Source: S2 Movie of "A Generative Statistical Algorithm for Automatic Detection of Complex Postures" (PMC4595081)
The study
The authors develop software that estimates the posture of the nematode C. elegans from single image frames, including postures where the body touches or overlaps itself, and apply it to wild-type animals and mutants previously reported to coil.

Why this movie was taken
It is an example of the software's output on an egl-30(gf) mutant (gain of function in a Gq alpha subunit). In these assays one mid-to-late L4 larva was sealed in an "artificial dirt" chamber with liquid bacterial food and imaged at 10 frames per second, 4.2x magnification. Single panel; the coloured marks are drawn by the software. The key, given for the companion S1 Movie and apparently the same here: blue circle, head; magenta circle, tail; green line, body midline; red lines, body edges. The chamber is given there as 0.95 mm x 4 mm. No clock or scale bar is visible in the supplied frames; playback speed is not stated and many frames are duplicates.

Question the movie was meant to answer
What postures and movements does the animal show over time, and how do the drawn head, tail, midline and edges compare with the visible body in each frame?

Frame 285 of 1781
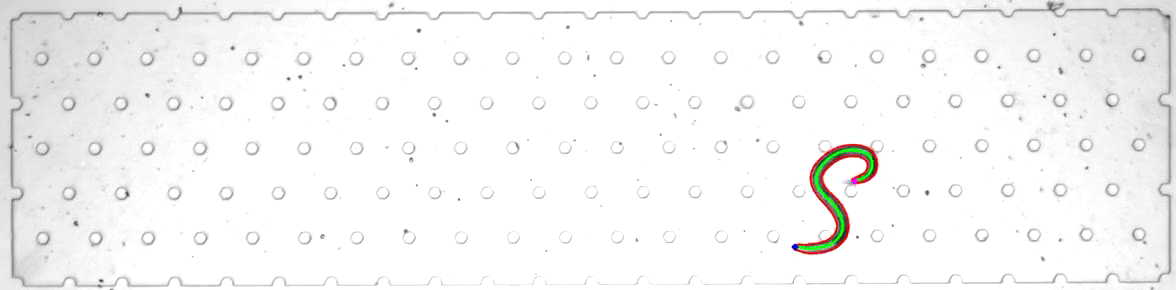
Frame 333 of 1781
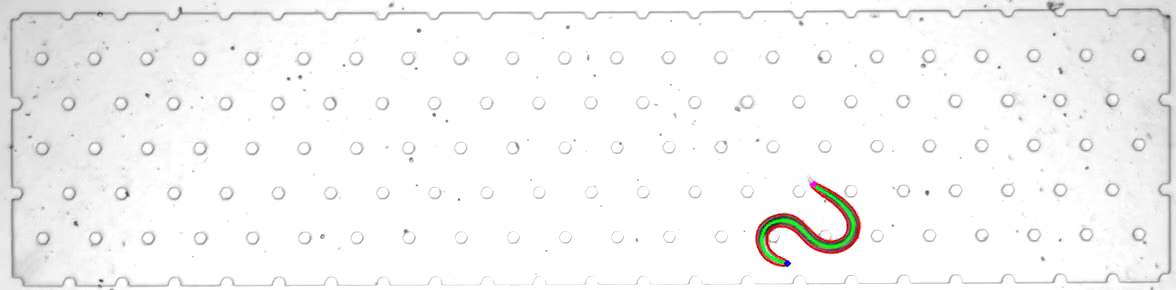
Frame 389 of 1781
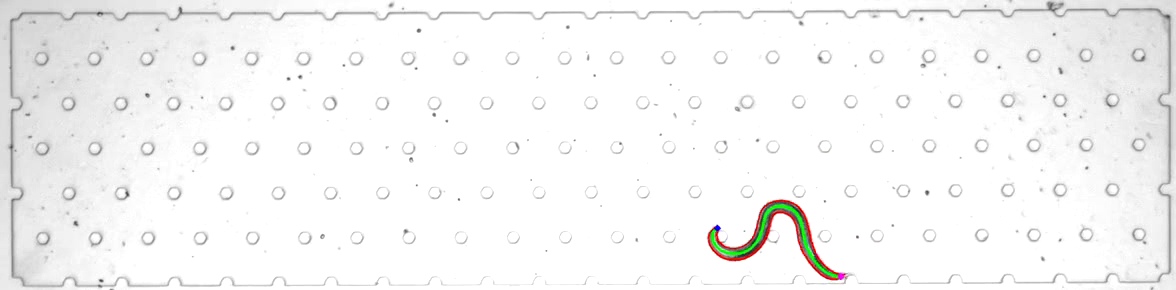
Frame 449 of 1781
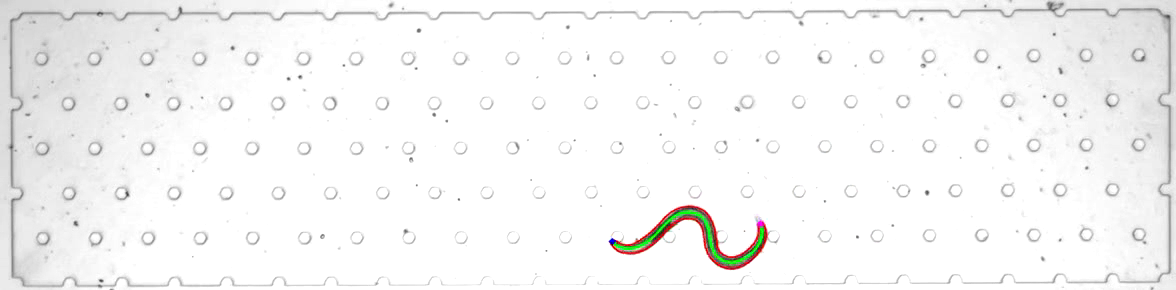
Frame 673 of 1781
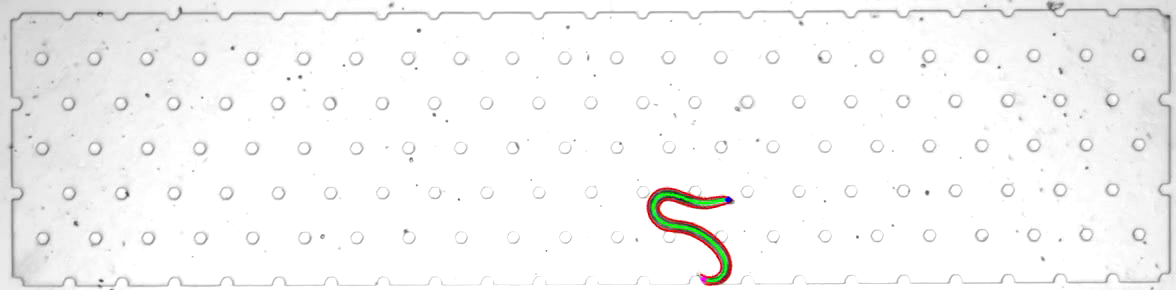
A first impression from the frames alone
The five turns that end reversals go to both sides, and in the sampled frames they strictly alternate. I traced the body from head to tail. The turning bend is clockwise at 204-255, counter-clockwise at 662-673, clockwise at 897, counter-clockwise at 1221-1265 and clockwise at 1553. In other work, post-reversal omega bends are strongly biased to the ventral side. If this larva never rolled about its long axis, at least two of its turns were therefore dorsal, so the ventral bias would be weak or lost. Excess Gq drive might let dorsal head motor output compete with the ventral RIV/SMD bias, or a refractory side might favour the opposite turn next time. Five events is few: strict alternation after the first would occur by chance about 1 in 16 times. Posts, or a roll between turns, could also produce it. The notes report coils on both sides but not this order across reversals.

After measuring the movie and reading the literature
Coiling worm's five reversal-ending turns alternate sides
One coiling mutant worm ended 5 of 5 main backward runs with a deep head bend, on strictly alternating sides, but five bends in one animal are compatible with chance, and the paper already plots that this mutant's head coils show little belly-side preference.

Three tests that the claim needs could not be made. No vulva or nerve cord marks the belly side, my brightness test for a roll was uninformative, and no wild-type or second mutant animal is supplied.

When a worm stops reversing it often bends its head deeply, usually toward its belly, before going forward. The first reader saw five such turns on alternating sides in one larva with overactive Gq signalling. That is correct. From signed curvature along the traced midline, the front third turns by +233, -169, +238, -125 and +230 degrees at the five exits: 5 of 5 as described, 4 of 4 pairs switching. The order survives moderate changes of window and timing, but not windows of 120 frames or more, nor starting 30 frames early. A pause at 115-130 would break it if counted as an exit, leaving 4 of 5 switches.

Is the order more than chance? Random exit times alternate 5.8% of the time, and the same five intervals slid along the record 8.2%. This pattern was picked after viewing, so a memory of the previous side is not needed. Equally deep bends on both sides occur inside forward runs.

I first thought the exit bend was simply the backward wave arriving at the head. A control weakened that. The earlier mid-body bend matches the exit side in 2 to 5 of 5 exits depending on lag, but it matches about as often in the middle of reversals, 70-84% at lags of 10-30 frames. It is what any backward wave does. Wave phase may set the side; this movie does not show it. The chamber wall is not close to the head third at any exit, while contact with posts was not measured.

The source paper answers the main biological question with 9-12 animals per genotype. In egl-30(gf), anterior coils start about equally ventrally and dorsally, roughly 54 to 46 by eye, against 69 to 31 in wild type (Fig 9B). It also ties these coils to the switch to forward movement and suggests that the initiating bend is exaggerated. No figure or supplement shows the order of sides. Elsewhere, wild-type worms made roughly four ventral turns per dorsal one, and omega and delta turns were independent in time.

So turning to both sides fits the paper's result, and the alternation is real in these frames but statistically weak. Gq acting on RIV or SMD, and a refractory side, are untested. Many reversals per animal with a ventral marker would decide.

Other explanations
1. Wave phase at the switch fixes the side: about 0.17. For: up to 5 of 5 sign matches. Against: matches depend on lag (2-5 of 5) and do not exceed the mid-reversal baseline. 2. True refractory or rebound alternation: about 0.07. For: 4 of 4 pairs switch. Against: chance 6-8%; 4 of 5 if the pause counts; one animal. 3. All turns ventral, with rolls between them: about 0.08. No roll was seen, but the brightness test was uninformative (30% of positions measurable, signal correlated 0.68 with curvature), so it is not excluded. 4. Posts or wall choose the side: about 0.07. The midline, mostly the rear body, comes within 8.6, 14.3 and 20.6 px of the bottom wall at exits 1, 2 and 4, but the head third stays at least 48 px away in 5 of 5. Contact with posts was not measured. 5. Label or tracing error: about 0.01; sides are visible in raw frames, and the one swap near an exit (907) was corrected. A residual bias in depth is also open: clockwise exits are deeper (peaks 260-279 against 201 degrees), 3 against 2 events.

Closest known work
Nearest: PMC4595081 (opened, source): same mutant and assay, near-equal dorsal and ventral anterior coils linked to switching. Left as new: only the order of sides in five exits of one animal. PMC11326294 (opened passages): wild type, 99-150 dorsal against 462-554 ventral post-reversal turns, direction partly predictable from activity and head curvature in the reversal; no Gq mutant, and no serial-order test in the passages read. PMC5030097 (opened passages): omega and delta turns are both ventrally biased and occur independently in time, like a random left-right step; wild type. PMC3614513 (opened passages): SER-2 acting through Go supports the ventral escape turn; no link to Gq tested in the passages read. PMC7338056 (opened, one methods passage only): nothing on side order seen. PMC5638609 and PMC6150489: abstracts from search only.

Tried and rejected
Wave carry-over as a special cause of exit side: the matches do not exceed the mid-reversal control. Roll detection from left-right brightness: uninformative. Extra direction changes at 691-730 and 958-982: the first belongs to the start of reversal 3, the second is a tail-loss tracing error. My earlier wording that exits 1, 2 and 4 lie near the wall is narrowed: the head third does not. Searches for serial order of worm turns found nothing on point, but they cover titles and abstracts only. That some turns are dorsal is not accepted as shown.

